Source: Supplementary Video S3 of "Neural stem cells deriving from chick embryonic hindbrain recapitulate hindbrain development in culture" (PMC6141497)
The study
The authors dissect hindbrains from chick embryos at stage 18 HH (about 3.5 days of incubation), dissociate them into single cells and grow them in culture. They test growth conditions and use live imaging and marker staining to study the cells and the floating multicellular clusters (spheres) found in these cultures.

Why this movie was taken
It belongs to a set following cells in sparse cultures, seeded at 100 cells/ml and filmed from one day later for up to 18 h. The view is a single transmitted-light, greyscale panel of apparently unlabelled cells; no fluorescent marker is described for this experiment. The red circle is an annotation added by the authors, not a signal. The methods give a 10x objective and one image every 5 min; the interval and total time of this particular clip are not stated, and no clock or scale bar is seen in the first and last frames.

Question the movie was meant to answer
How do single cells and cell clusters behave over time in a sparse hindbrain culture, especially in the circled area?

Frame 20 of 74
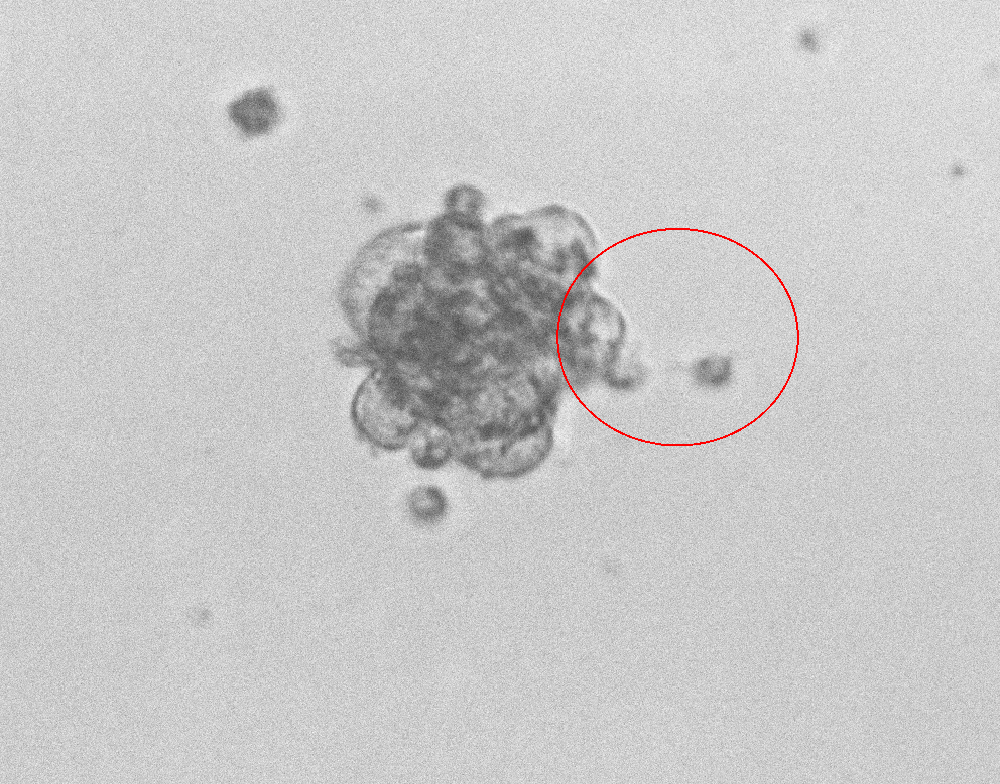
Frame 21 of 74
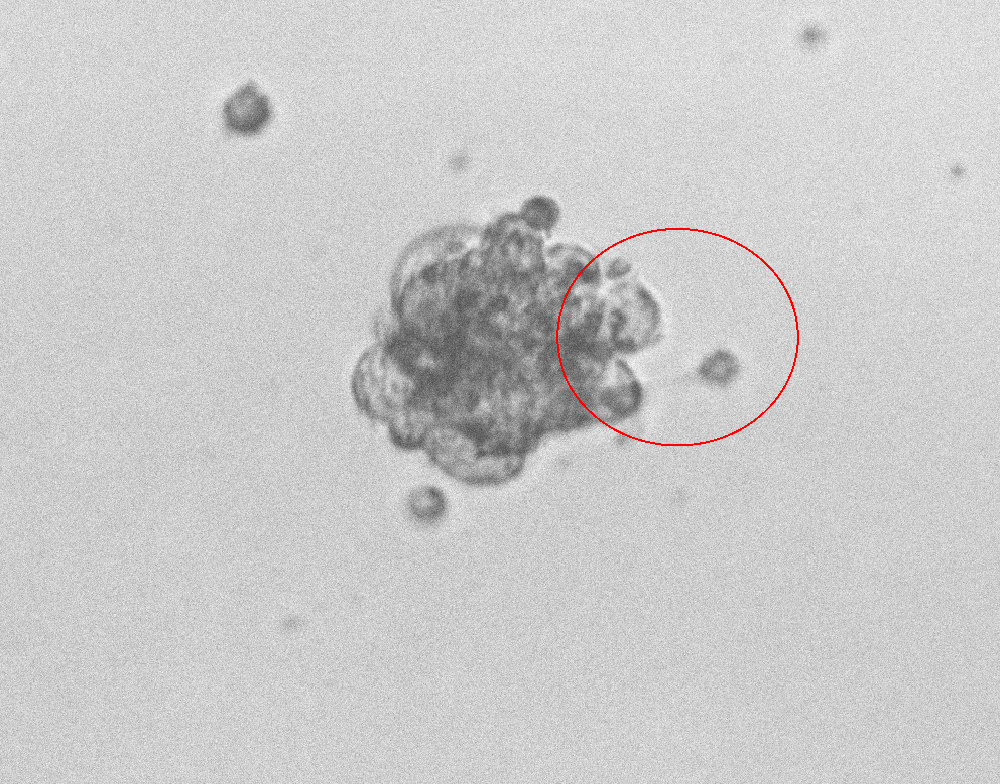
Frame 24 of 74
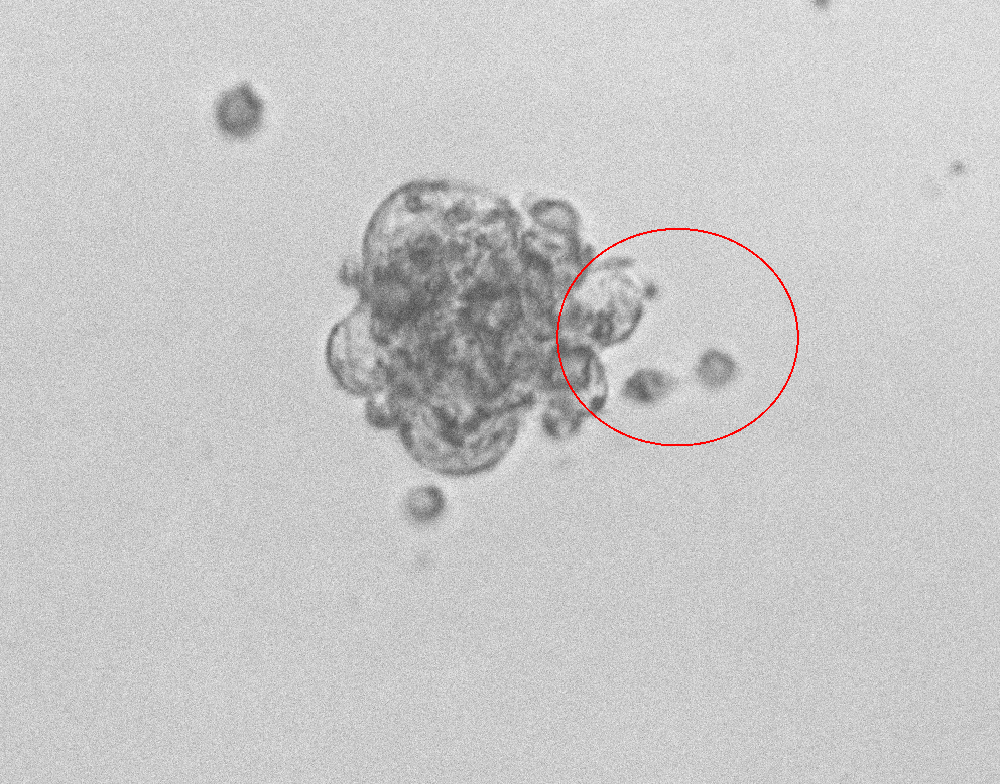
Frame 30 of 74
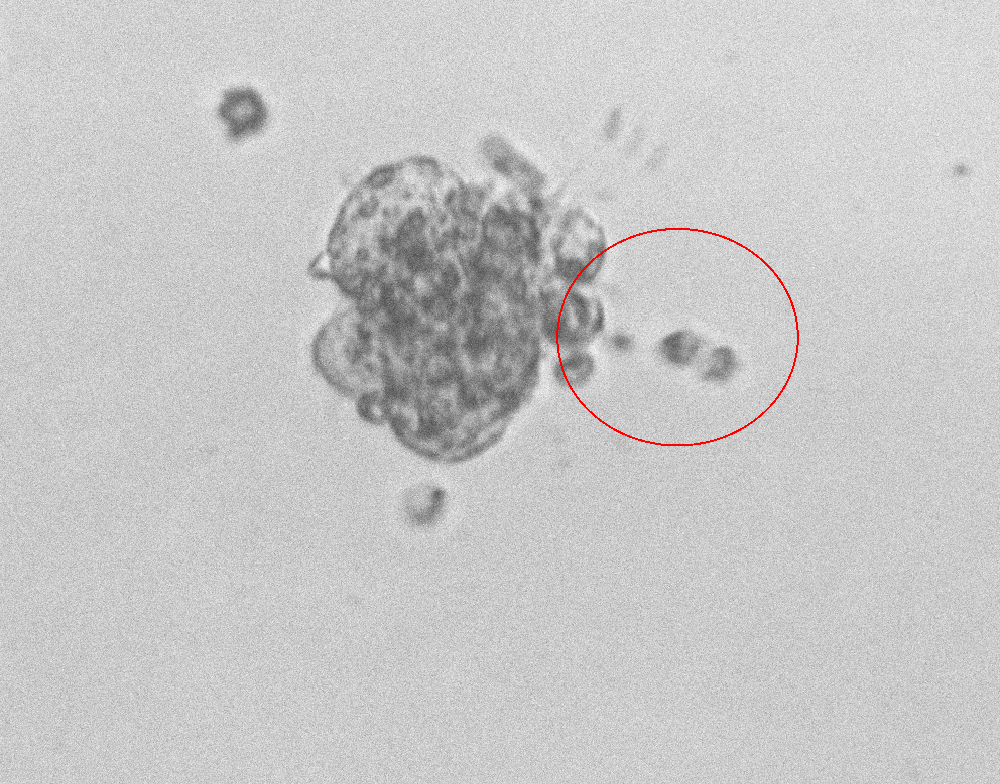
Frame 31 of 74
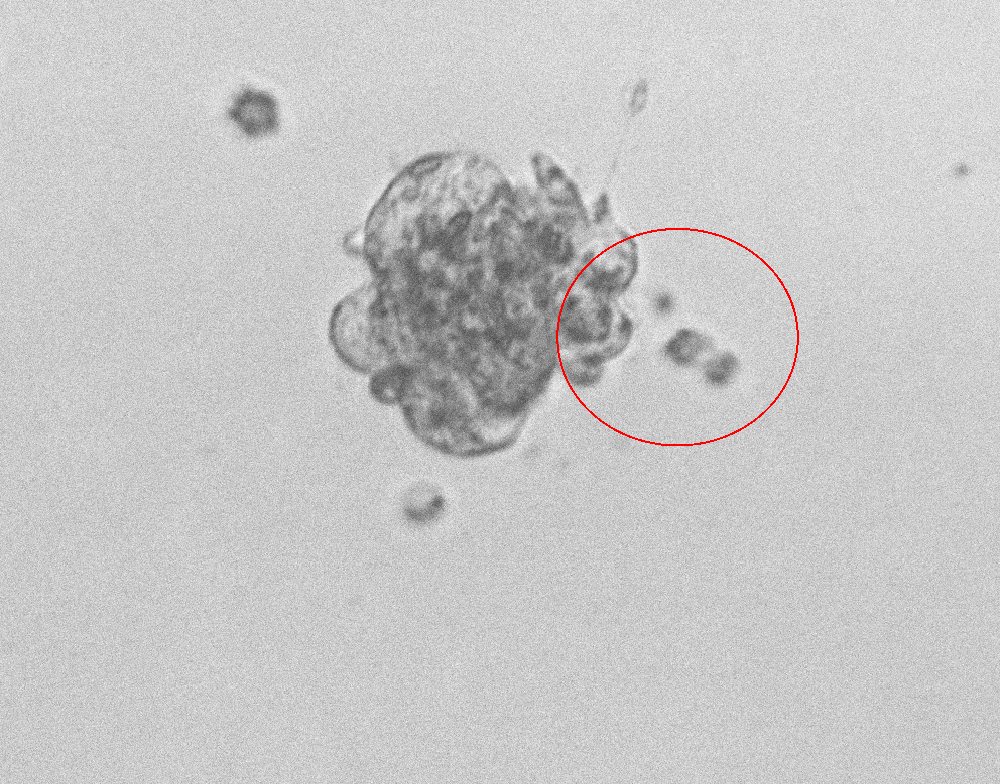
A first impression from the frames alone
Two-step recruitment: a cell leaves the cluster's edge, pairs with the lone cell, and both are then apparently taken up. Seen: the first direct encounter (frames 9-12) parts. A small cell then stands clear of the cluster's edge (frame 24) and closes on the almost still lone cell (frames 26-30). The two stay side by side until the cluster returns (frames 38-39). They follow its retreat (frame 41) and are no longer separate by frame 44. Inference: cells at a cluster's edge may exchange freely, and a small intermediate aggregate may be captured more easily than a single cell. Established: neural spheres in culture can move and merge, so aggregation alone is not new; the possible novelty is the route of release, pairing and recapture. This is one event, and the second cell's origin in the chain is inferred through blur.

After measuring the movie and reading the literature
Cluster cell fetches a lone cell
In one filmed event, a cell leaves the edge of a chick hindbrain cell cluster, pairs with a nearby lone cell and both rejoin the cluster; the paper itself reports this, but does not mention a faint line that crosses the gap between the two before the first cell lets go.

Not tested, and not testable here: whether doublets are captured more easily than single cells, who the second cell is (no label, one focal plane), and whether any force acts between the cells. All that follows is one event.

The sequence is real. An edge cell of the cluster first stretches out and touches a lone cell, then parts from it (frames 6-11). Later a cell emerges from the same flank, stands clear in frame 24, closes on the nearly still lone cell, and stays beside it until the cluster returns and both merge with its edge (38-43). Separation falls from 72 to 41 px over frames 24-28 and then holds. The lone cell is still dark in frame 42 beside a separate, unexplained pale disc, so it did not simply fade. 'Taken up' is best read as attached at the edge.

The first reader thought the route of release, pairing and recapture might be new. It is not. The paper says recruitment 'occurred via a detachment of a cell from an existing cluster, its contacting to a remote cell, and their co-merging into the sphere', and Fig 2B outlines both cells through this event. The claim about easier capture of doublets has no support beyond one captured pair.

One detail goes beyond the paper. A faint line crosses the gap to the lone cell before the edge cell is clear. Its contrast is 5.0-8.8 grey levels in 4 of 4 frames 20-23, against 1.7-2.4 in the six frames before any contact. As a check for optical halo, the same measure on another free cell near the cluster reached 5 in 1 of 39 frames. Evidence against: frame 19 shows no line, frame 18 is positive in only one of two measures, frame 22 is weak near the cell, and 13-17 are near background. The line may be a thin cell process, which would put contact before release. That is inference; passive shedding from a rocking cluster could still move the cell.

Thin bridges holding neural progenitors to spheres are known: optical-trap work shows a faint filopodial bridge from a single cell to a neurosphere (PMC3367915), and the source's Fig 3 shows actin-positive bridges between older spheres. What is left is a small point about order in one event. None of five other movies, sampled, showed a second case. Membrane-labelled edge cells filmed every few seconds in 3D, with the line cut before release, would decide it.

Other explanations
1. The second cell was always free and only overlapped the cluster. For: one focal plane, no label. Against: no separate cell lies there in frames 5-21, it is seen emerging from the flank in 22-24, and the authors outline it as an edge cell in Fig 2Ba-b. About 8%.
2. Passive drift: the rotating cluster sheds a loose cell that drifts into the lone cell. For: the cluster rocks and turns, debris floats by. Against: closure over five consecutive frames onto a still target, then lasting contact. About 40% as the driver of motion; compatible with adhesion after contact.
3. The line is an optical halo between two objects. For: bright halos ring the lobes, frame 19 is blank, and the control reached 5.2 once. Against: 4 consecutive frames of 4, two scoring 7-9, not seen in frames 1-6. About 35%.
4. The lone cell faded or sank, leaving the pale disc seen from 42 on. Against: disc and dark lone cell are both visible in frame 42. About 7%. The disc is unexplained.
5. Doublets are captured more easily than singles: not supported and untestable here (1 doublet captured; 1 earlier contact of the single parted).

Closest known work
PMC6141497 (opened): the same event in the same movie, in words and panels. Left as new: only the earlier touch and the faint line before release.
PMC3367915 (opened, passages): optical-trap study of neural progenitors; irreversible adhesion after about 5 s of contact, by membrane or filopodia, with a faintly visible filopodial bridge joining a single cell to a neurosphere. Same: thin bridges holding single neural cells. Differs: cells brought together by the trap, no cell released from the sphere as a go-between; it also says spheres do not disassemble by shaking or thermal effects alone.
PMC10483614 (opened, passages): cancer clusters in gel merge through actin-rich protrusions and multicellular outgrowths; release and recapture not found in the passages read.
PMC8074759 (abstract opening only, not opened): finger-like protrusions and contact between floating lung-cancer cells.

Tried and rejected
Loss of the lone cell into the pale disc: rejected, both are present in frame 42. Stage drift or repeated frames: rejected. Dating the line continuously from the contact in 9-10: not supported, since 13-17 and 19 are near background and 11-12 are confounded. Halo as the whole explanation: made less likely, not excluded, by the second free cell (1 of 39 frames). Lone-cell shift from x 728-735 (frames 1-6) to 710-721 (10-23) as proof of pull: not used, because its position was not corrected for drift and the speck reference starts only at frame 15. Automatic tracking of the pale disc failed where the cluster edge entered the window.

